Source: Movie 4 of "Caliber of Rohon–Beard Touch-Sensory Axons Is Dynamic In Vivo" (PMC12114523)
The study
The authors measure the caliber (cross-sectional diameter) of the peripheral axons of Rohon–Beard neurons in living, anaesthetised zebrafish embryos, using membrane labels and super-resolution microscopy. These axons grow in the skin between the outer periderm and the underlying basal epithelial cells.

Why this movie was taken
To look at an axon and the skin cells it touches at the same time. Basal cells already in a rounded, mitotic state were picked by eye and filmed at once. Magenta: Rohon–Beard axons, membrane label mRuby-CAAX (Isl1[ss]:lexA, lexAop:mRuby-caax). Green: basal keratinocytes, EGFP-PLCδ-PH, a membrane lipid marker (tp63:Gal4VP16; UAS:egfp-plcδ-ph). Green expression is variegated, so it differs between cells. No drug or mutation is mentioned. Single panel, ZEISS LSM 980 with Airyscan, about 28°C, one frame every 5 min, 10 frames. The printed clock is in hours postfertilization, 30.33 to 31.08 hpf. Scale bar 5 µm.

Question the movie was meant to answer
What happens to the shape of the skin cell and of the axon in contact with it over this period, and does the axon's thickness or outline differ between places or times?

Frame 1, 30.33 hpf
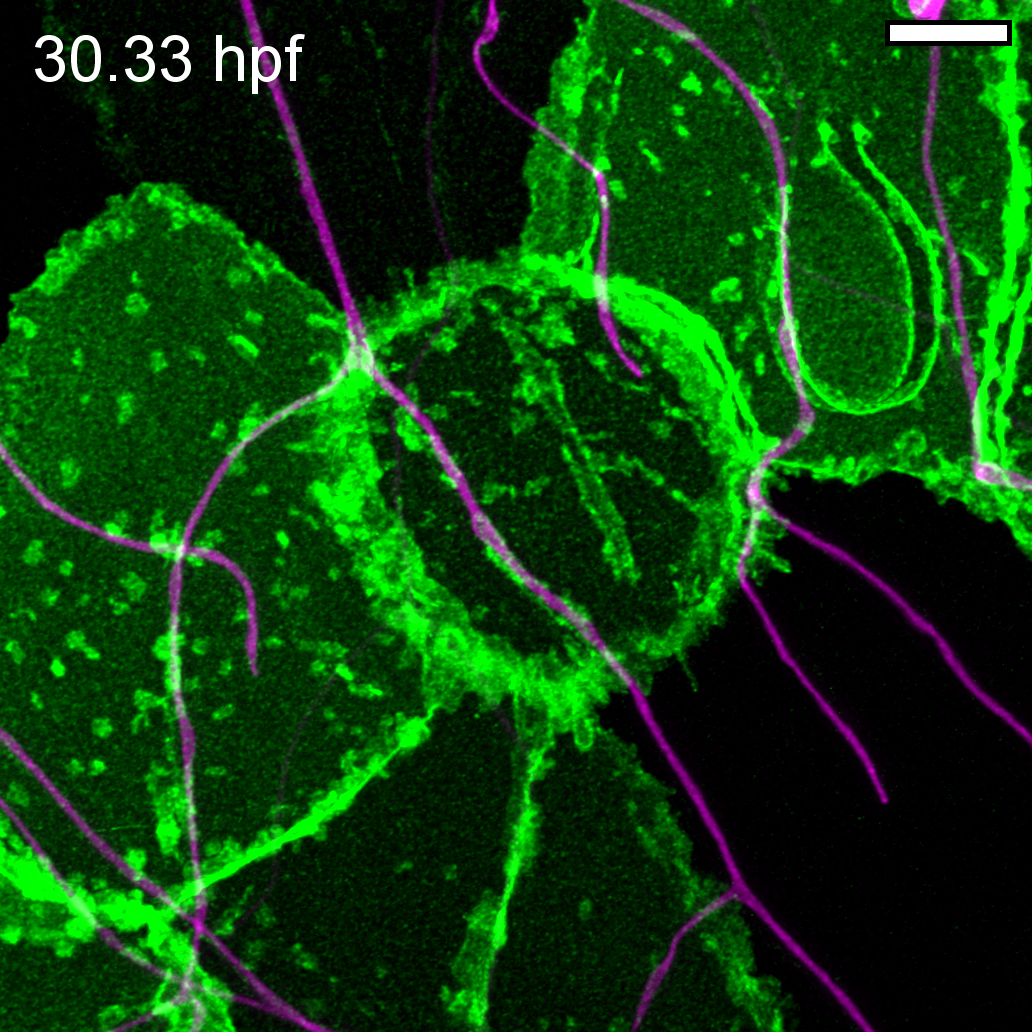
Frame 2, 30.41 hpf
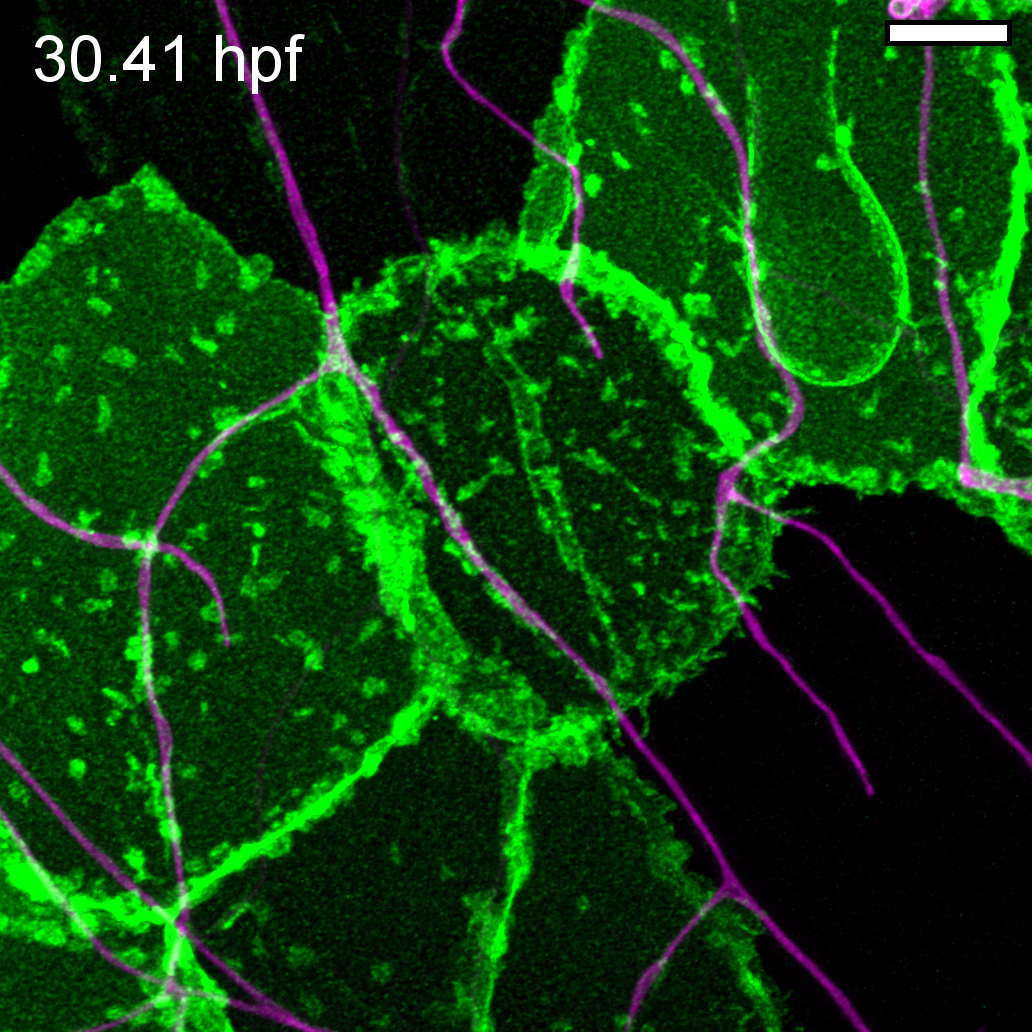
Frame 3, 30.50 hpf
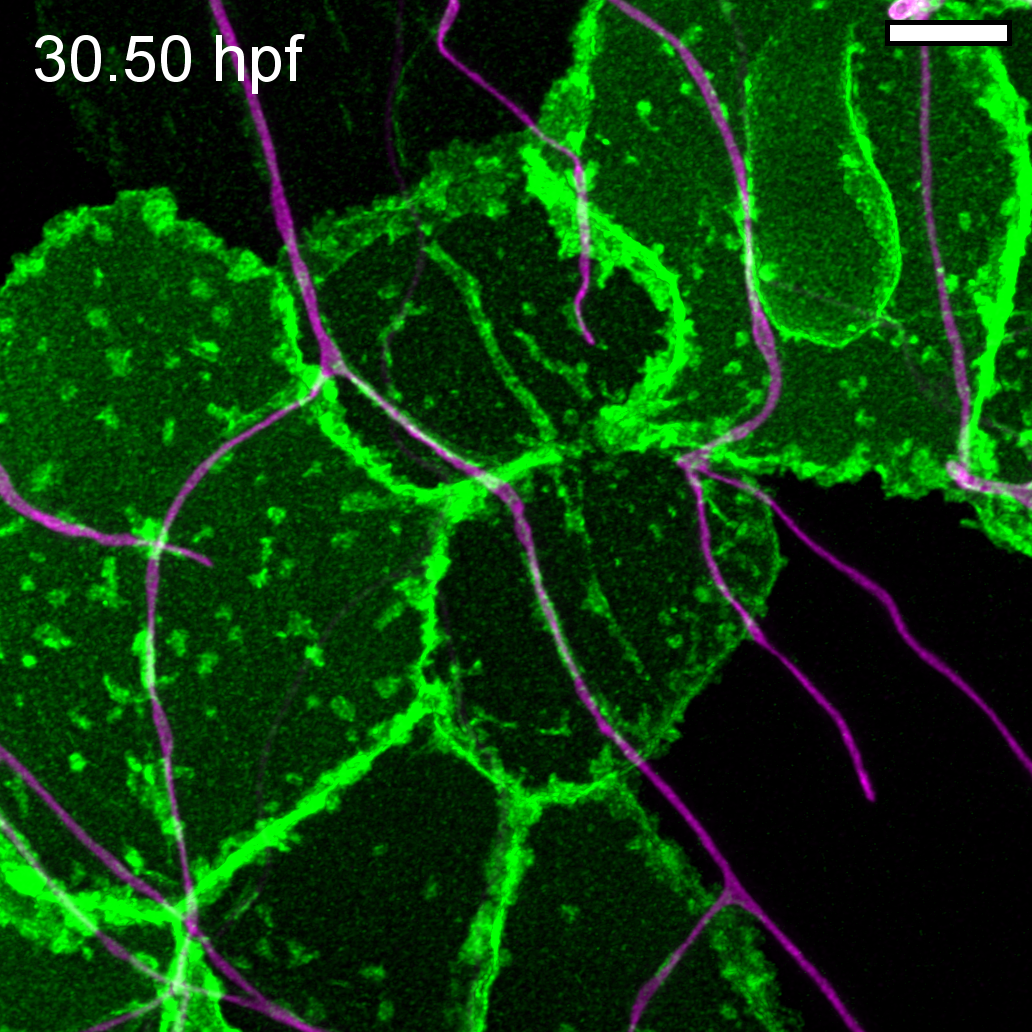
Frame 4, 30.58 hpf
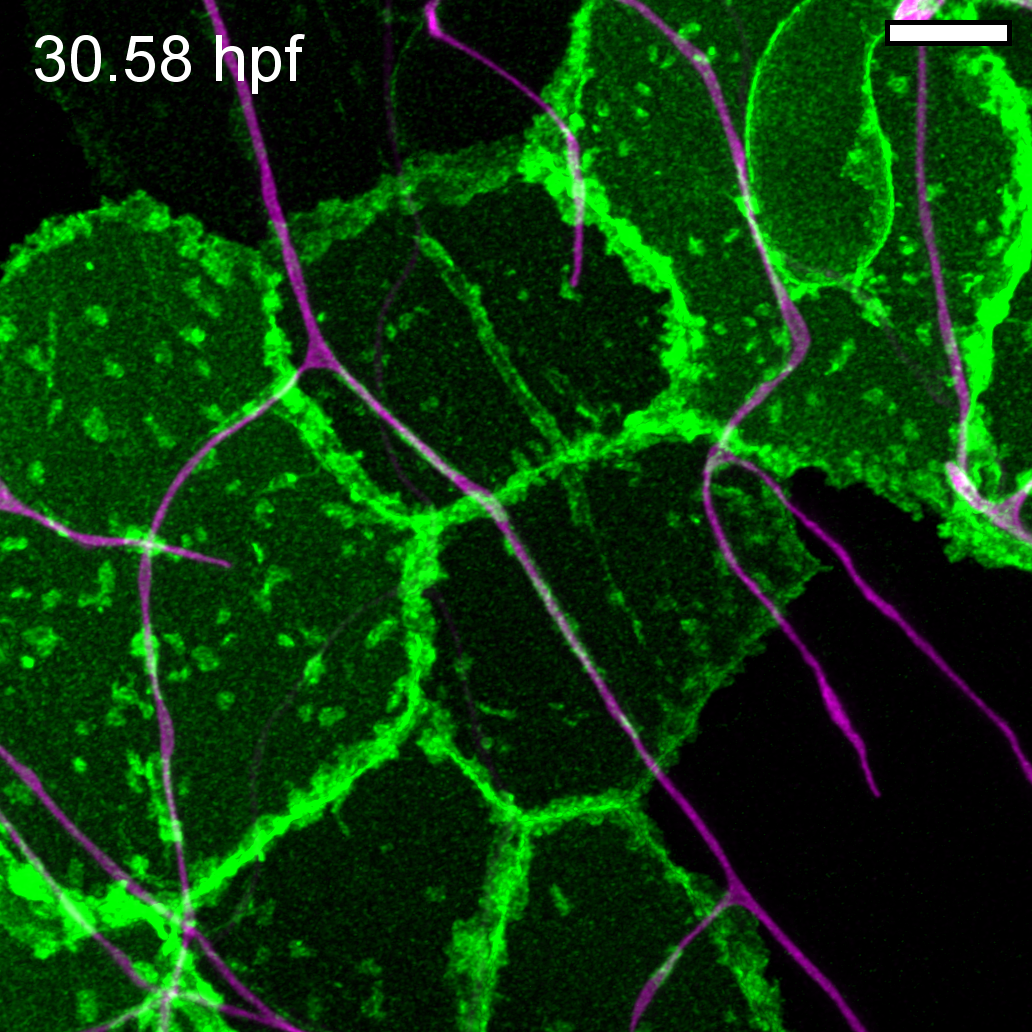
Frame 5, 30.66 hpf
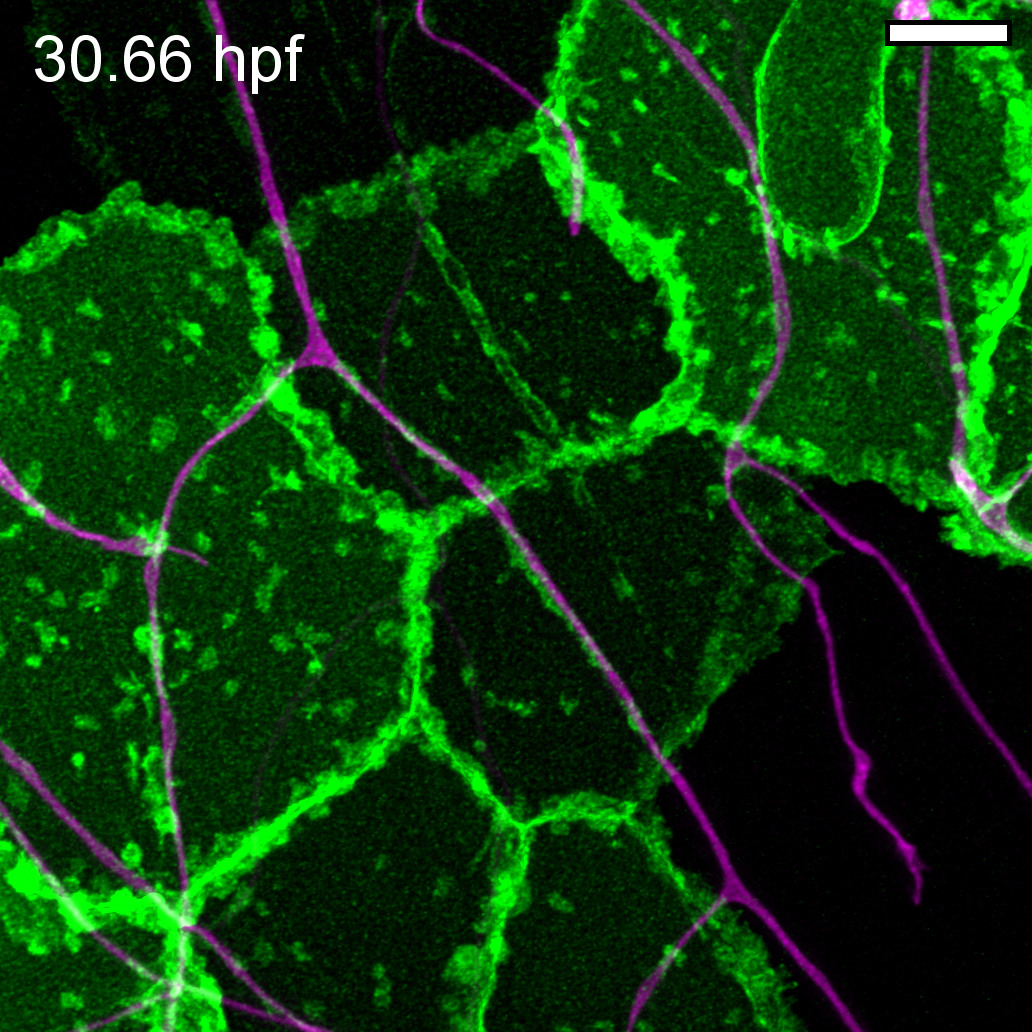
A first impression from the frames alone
A paired PH-labelled line without a visible labelled axon survives cytokinesis and is kept mainly by one daughter. Seen: two close parallel membrane lines lengthen in the mitotic cell and span the cleavage site. They then largely vanish from the lower daughter but persist, narrower and patchy, in the upper one to the end. They run roughly parallel to the crossing axon, and no mRuby fills them. Established: PI(4,5)P2-rich domains form in basal cells beneath Rohon-Beard axons. Inference: this could be the contact domain or groove of an unlabelled axon, a trace left by a withdrawn axon, or a simple membrane fold. If axon-related, it would be a contact structure kept through mitosis and inherited unequally.

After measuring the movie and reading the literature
An axon-like track without a visible axon
In the one dividing skin cell filmed, a narrow double membrane line like the one under a touch axon, but with no labelled axon visible in it, runs through both daughter cells after division and then fades, first in the lower daughter and only partly in the upper one.

What cannot be settled comes first. No movie here labels every axon, gives depth, or removes axons, and the other three movies have no skin label. Everything below rests on one line in one dividing cell.

Basal skin cells of the zebrafish embryo gather PI(4,5)P2 in narrow strips of membrane beneath touch axons. Here a cell divides under a bright axon, and the first reader saw a second strip with no axon in it.

The strip is real. It stands 2.3 to 3.7 times above background in 10 of 10 frames and resolves in places as two rails, mostly 0.4-0.8 um apart. Red signal in it equals the noise beside it in 9 of 10 frames; in the other a displaced axon overlaps. A dim axon in the same cell is over 20 times brighter. The strip lengthens as the cell re-spreads, as the labelled axon does in the paper's plot.

The "one daughter" part needs rewording. In frame 4 both daughters carry the strip: 9 of 9 segments in the upper, 4 of 5 in the lower. By frames 9-10 the lower has 0 of 5 and the upper 7 of 8 and 7 of 10. In frame 3 the lower strip barely clears nearby clutter. The labelled axon's strip in the lower daughter persists, so dimming alone is not enough. This is mainly uneven fading after division, though the lower part was already weaker at frames 3-4.

What made it? When the channels slip in frame 6, the labelled axon's own strip becomes a similar empty line. The strip's upper end lies within 1 um of the dim axon in 6 of 8 frames from frame 3, untested against chance. Labelling is uneven, and a second red-negative strip lies next door. Published work shows that coherent strips in zebrafish need axons and vanish soon after axotomy. An unlabelled or just-withdrawn axon is the best account, at about 70%, and those two cannot be separated. Against a simple rule, the dim axon makes no strip in the upper daughter. A fold or periderm imprint remains possible.

The paper prints the strip in Figures 7A and 8C without comment in the legends or in the passages I read. The nearest work, PMC6450671, already describes these strips and their need for axons. What is left is small: in this one cell, contact strips are present in the rounded mitotic cell and in both daughters afterwards. Full axon labelling with z-stacks over many divisions would test it.

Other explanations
1. Membrane fold or crease, or an imprint of an overlying periderm border (about 20%). For: no mRuby; rounded cells have spare membrane; line and cell flatten together; periderm is unlabelled. Against: narrow, two-railed in places, crosses the new cell border and lasts about 35 min in the upper daughter; coherent lines need axons in published neurog1 tests.

2. Branch of the dim labelled axon itself (under 5%). For: upper end near its bend. Against: red on the line is at background while the dim axon is over 20 times above it.

3. Channel slip separating a labelled axon from its domain (under 3%). It does occur in frames 6 and 10, but the labelled axon keeps its own separate domain in the other frames.

4. Unequal inheritance fixed at cytokinesis (about 5%). Against: lower daughter has the line in 4 of 5 segments in frame 4 and loses it later. The lower part is already weaker than the upper at frames 3-4 (2.67 v 3.17; 2.45 v 3.64), so some initial inequality is not excluded.

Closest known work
PMC6450671 (Jiang et al. 2019, eLife), opened by passages; nearest. Same: PLCdelta-PH linear apical domains in zebrafish basal cells beneath sensory axons; sparse axon labelling is noted; axons needed to form and keep domains; in Drosophila, sheaths without dendrites lie beside dendrites, suggesting they persist after retraction; some axons lack PIP2 enrichment. Different: mostly later stages, and keyword search found no passage on dividing cells. Left as new: only that such a domain (the labelled axon's, and the empty line) is seen in one rounded mitotic cell and in both daughters afterwards.
PMC12114523 (source), opened: same movie, caliber only.
PMC10791129 and PMC8200473: search openings only, not opened.
O'Brien 2012, Rasmussen 2015 and Rosa 2023 are cited by the source but did not come up in my searches and were not read.

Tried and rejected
- Hidden weak mRuby in the line: not found where the dim axon is obvious.
- General dimming as sole cause of the lower loss: the labelled axon's domain stays.
- The first lower-daughter null used one offset each side and was contaminated at frame 3 (+40 gave 83 against 89 on the line); it was rerun with eight offsets. Frame 3 remains weak.
- PH 0.90 under the labelled axon in the lower daughter at frame 10 is a reading off the domain: green and red are locally offset there. Scan motion or true axon movement could cause that offset; not resolved.
- Whole-frame shift estimates in a check disagree with the images and were not used.
- Dim axon as a second domain control: raised PH in the neighbour in 3 of 5 frames, in the upper daughter in 0 of 6 clearly. This goes against a simple rule that every axon makes a line.
- The short retracting axon at upper right as the source: its tip lies elsewhere.
- First scripts failed on an import.

